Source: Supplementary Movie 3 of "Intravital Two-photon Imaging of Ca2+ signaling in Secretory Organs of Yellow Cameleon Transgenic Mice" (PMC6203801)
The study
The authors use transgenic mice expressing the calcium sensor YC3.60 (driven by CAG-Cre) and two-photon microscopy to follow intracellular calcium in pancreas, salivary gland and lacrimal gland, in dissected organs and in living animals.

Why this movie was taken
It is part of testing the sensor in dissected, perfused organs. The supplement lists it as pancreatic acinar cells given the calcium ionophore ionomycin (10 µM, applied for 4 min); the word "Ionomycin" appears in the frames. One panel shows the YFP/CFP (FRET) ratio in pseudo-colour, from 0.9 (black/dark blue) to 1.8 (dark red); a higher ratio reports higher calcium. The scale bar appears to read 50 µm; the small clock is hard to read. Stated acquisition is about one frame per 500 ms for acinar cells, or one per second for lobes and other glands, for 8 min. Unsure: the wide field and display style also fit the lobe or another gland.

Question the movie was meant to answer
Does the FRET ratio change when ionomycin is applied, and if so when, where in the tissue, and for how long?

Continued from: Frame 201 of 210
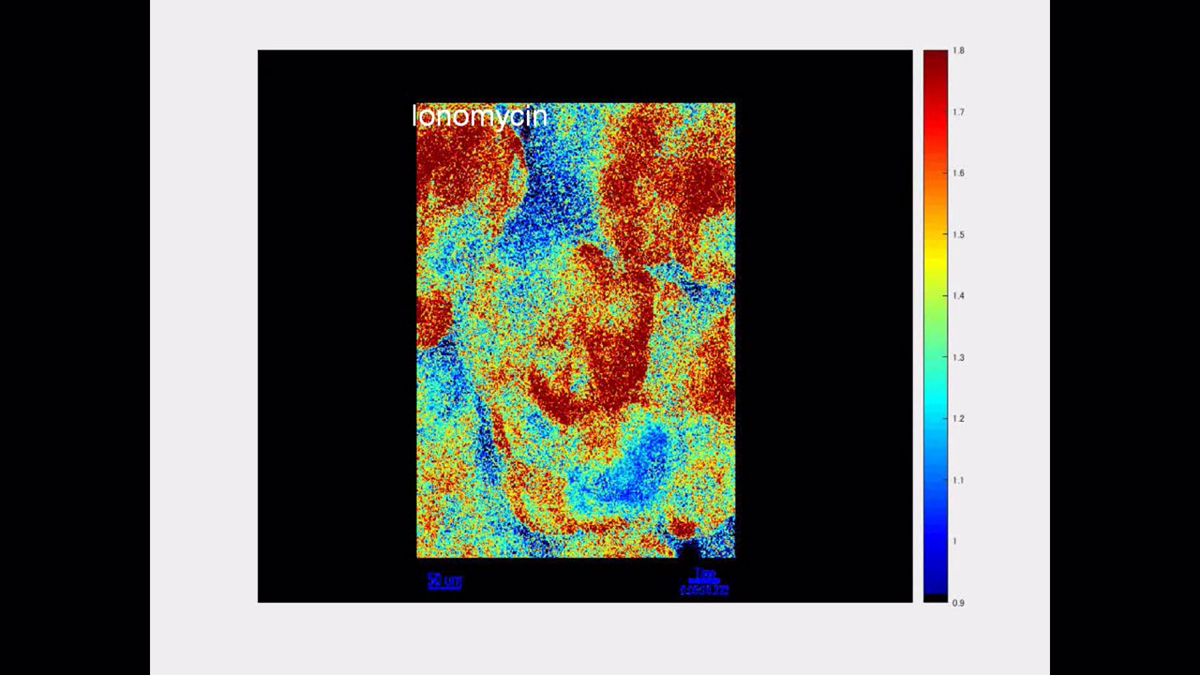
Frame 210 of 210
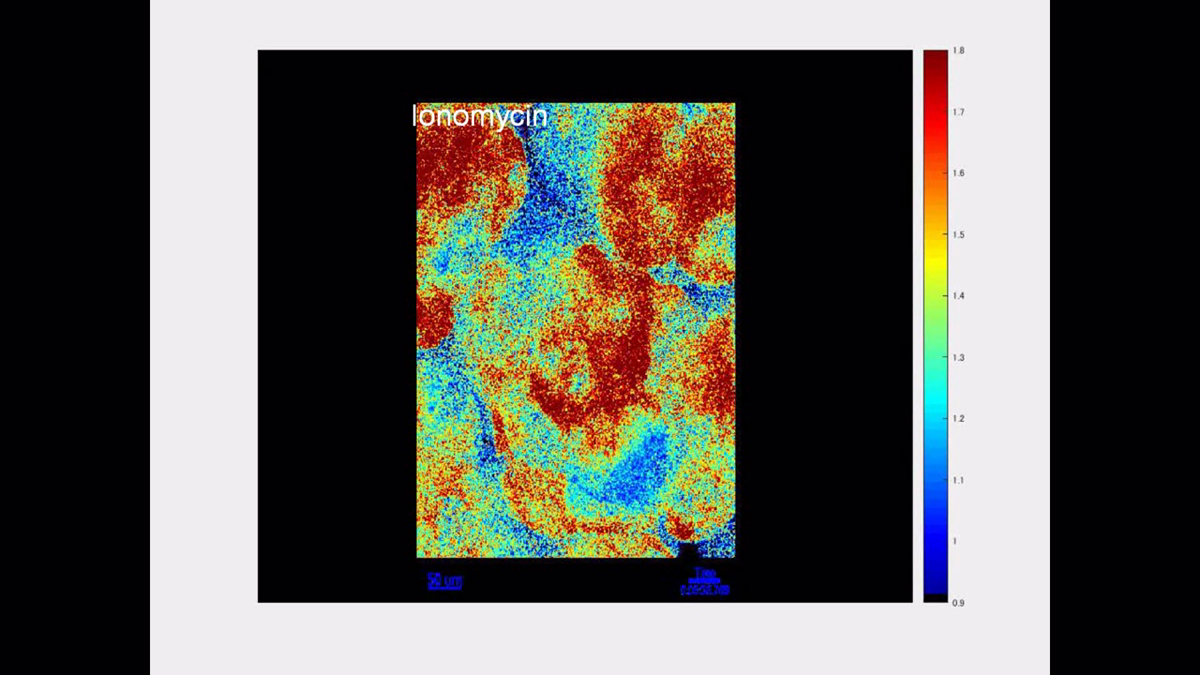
The gland ends with its cells still loaded with calcium and no recovery anywhere, 3 min 8 s after the ionomycin label appeared. The cores of the strongest groups remain at the YC3.60 display ceiling, with the upper group beside the wide cleft filling in slightly more. The slower tissue is still gaining: the lower flank rises by about 0.03, to about 1.45, over the roughly 12 s of this interval, about as fast as before, and the small rounded lobule edges up to just under 1.7. Supply of calcium therefore probably still exceeds pumping in these cells, and no plateau has been reached.

The lagging patch persists, and the smooth crescent becomes more wedge-shaped while its core stays near 1.1. Nearby cleft edges and cell groups shift too, as the tissue drifts slowly, so slight movement or focus change probably contributes to that reshaping.

Overall, ionomycin produces a slow, patchy and sustained rise across most of the tissue. The middle of the wide cleft stays low, near 1.05, consistent with a response mainly confined to cells, but its outer end has risen to about 1.25, perhaps from cells or blurred signal above or below it. Washout is never shown, so the movie cannot tell whether the rise reverses.

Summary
Secretory cells keep cytosolic calcium low by pumping it into the ER and out of the cell. Ionomycin overrides this without receptors: in other cells it empties the ER and so opens store-operated entry channels [PMC5430212], and YC3.60 reports the resulting rise. The on-screen clock runs from 1:03 to 5:39, with a new image about every 6.3 s, so faster calcium spikes could be missed.

From frame 1 to frame 59 (2:18) the gland rests, with groups averaging about 0.92 to 1.05, close to the display floor. The ionomycin label appears at frame 69 (2:31). A few groups are already very slightly raised one image earlier, and about half the tissue is up by frame 74. Separate cell groups climb in place, with no visible travelling front. By frame 119 (3:33) the strongest average about 1.45 to 1.6. By frame 174 (4:55) the cores of both upper groups and much of the central lobule are near the 1.8 display ceiling, while slower tissue continues to rise. The field-wide gain slows from about 0.23 per minute near frame 89 to about 0.08 near frame 200, and cells below the ceiling slow too. At frame 210 calcium remains high, with no recovery. Uneven drug loading probably explains the staggered rise, but sensor level, depth and store content could contribute.

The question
Yes, the ratio changes, but the movie answers the question only partly. Frames 1 to 59 show a steady baseline. Frames 64 to 74 show the first rise, frames 89 to 147 its main growth, and frames 174 to 210 its persistence with slowing gain. Nearly all the tissue responds, most strongly in the upper groups and central lobule, which pass half their rise roughly 30 to 60 s after the label. Much of the lower flank takes over 90 s, the smooth crescent responds weakly, and the middle of the wide upper cleft stays low, although its outer end rises late, perhaps from blurred neighbouring signal. The response lasts from the label to the end, about 3 min 8 s. That is shorter than the stated 4 min application, so washout is never seen and full duration and reversibility are unknown. The true peak is hidden by the display ceiling. The gland's identity is also unconfirmed: by the scale bar the rounded units are lobule-sized, not single acini.

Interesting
1. The smooth crescent climbs steadily but only from about 0.95 to 1.14, beside cells that reach 1.7. A fully saturated or purely autofluorescent signal fits this poorly; weak drug access, a partly masked signal, light blurred in from neighbours or a different structure such as a duct or islet remain possible. The weak response is clear; its cause is not. Raw CFP and YFP images, lower detector gain, and duct and islet markers would test this.

2. Resting ratio predicts response strength only loosely. Regions reading higher at rest tend to rise earlier and end somewhat higher, but the opposite upper corner started among the lowest and finished among the highest. Local drug access may matter more than resting calcium. I am moderately confident in the pattern, with the caution that the display floor compresses resting differences. Per-cell traces, in-situ calibration and a co-perfused diffusible dye would test it.

3. Calcium rises early in bands within the central lobule and along the small lower lobule's rim, not as a simple outside-in front. Some cells may load faster, hold larger stores or lie closer to the surface. I am moderately sure of the pattern but not the cause. Z-stacks and ionomycin in calcium-free medium would help separate these.

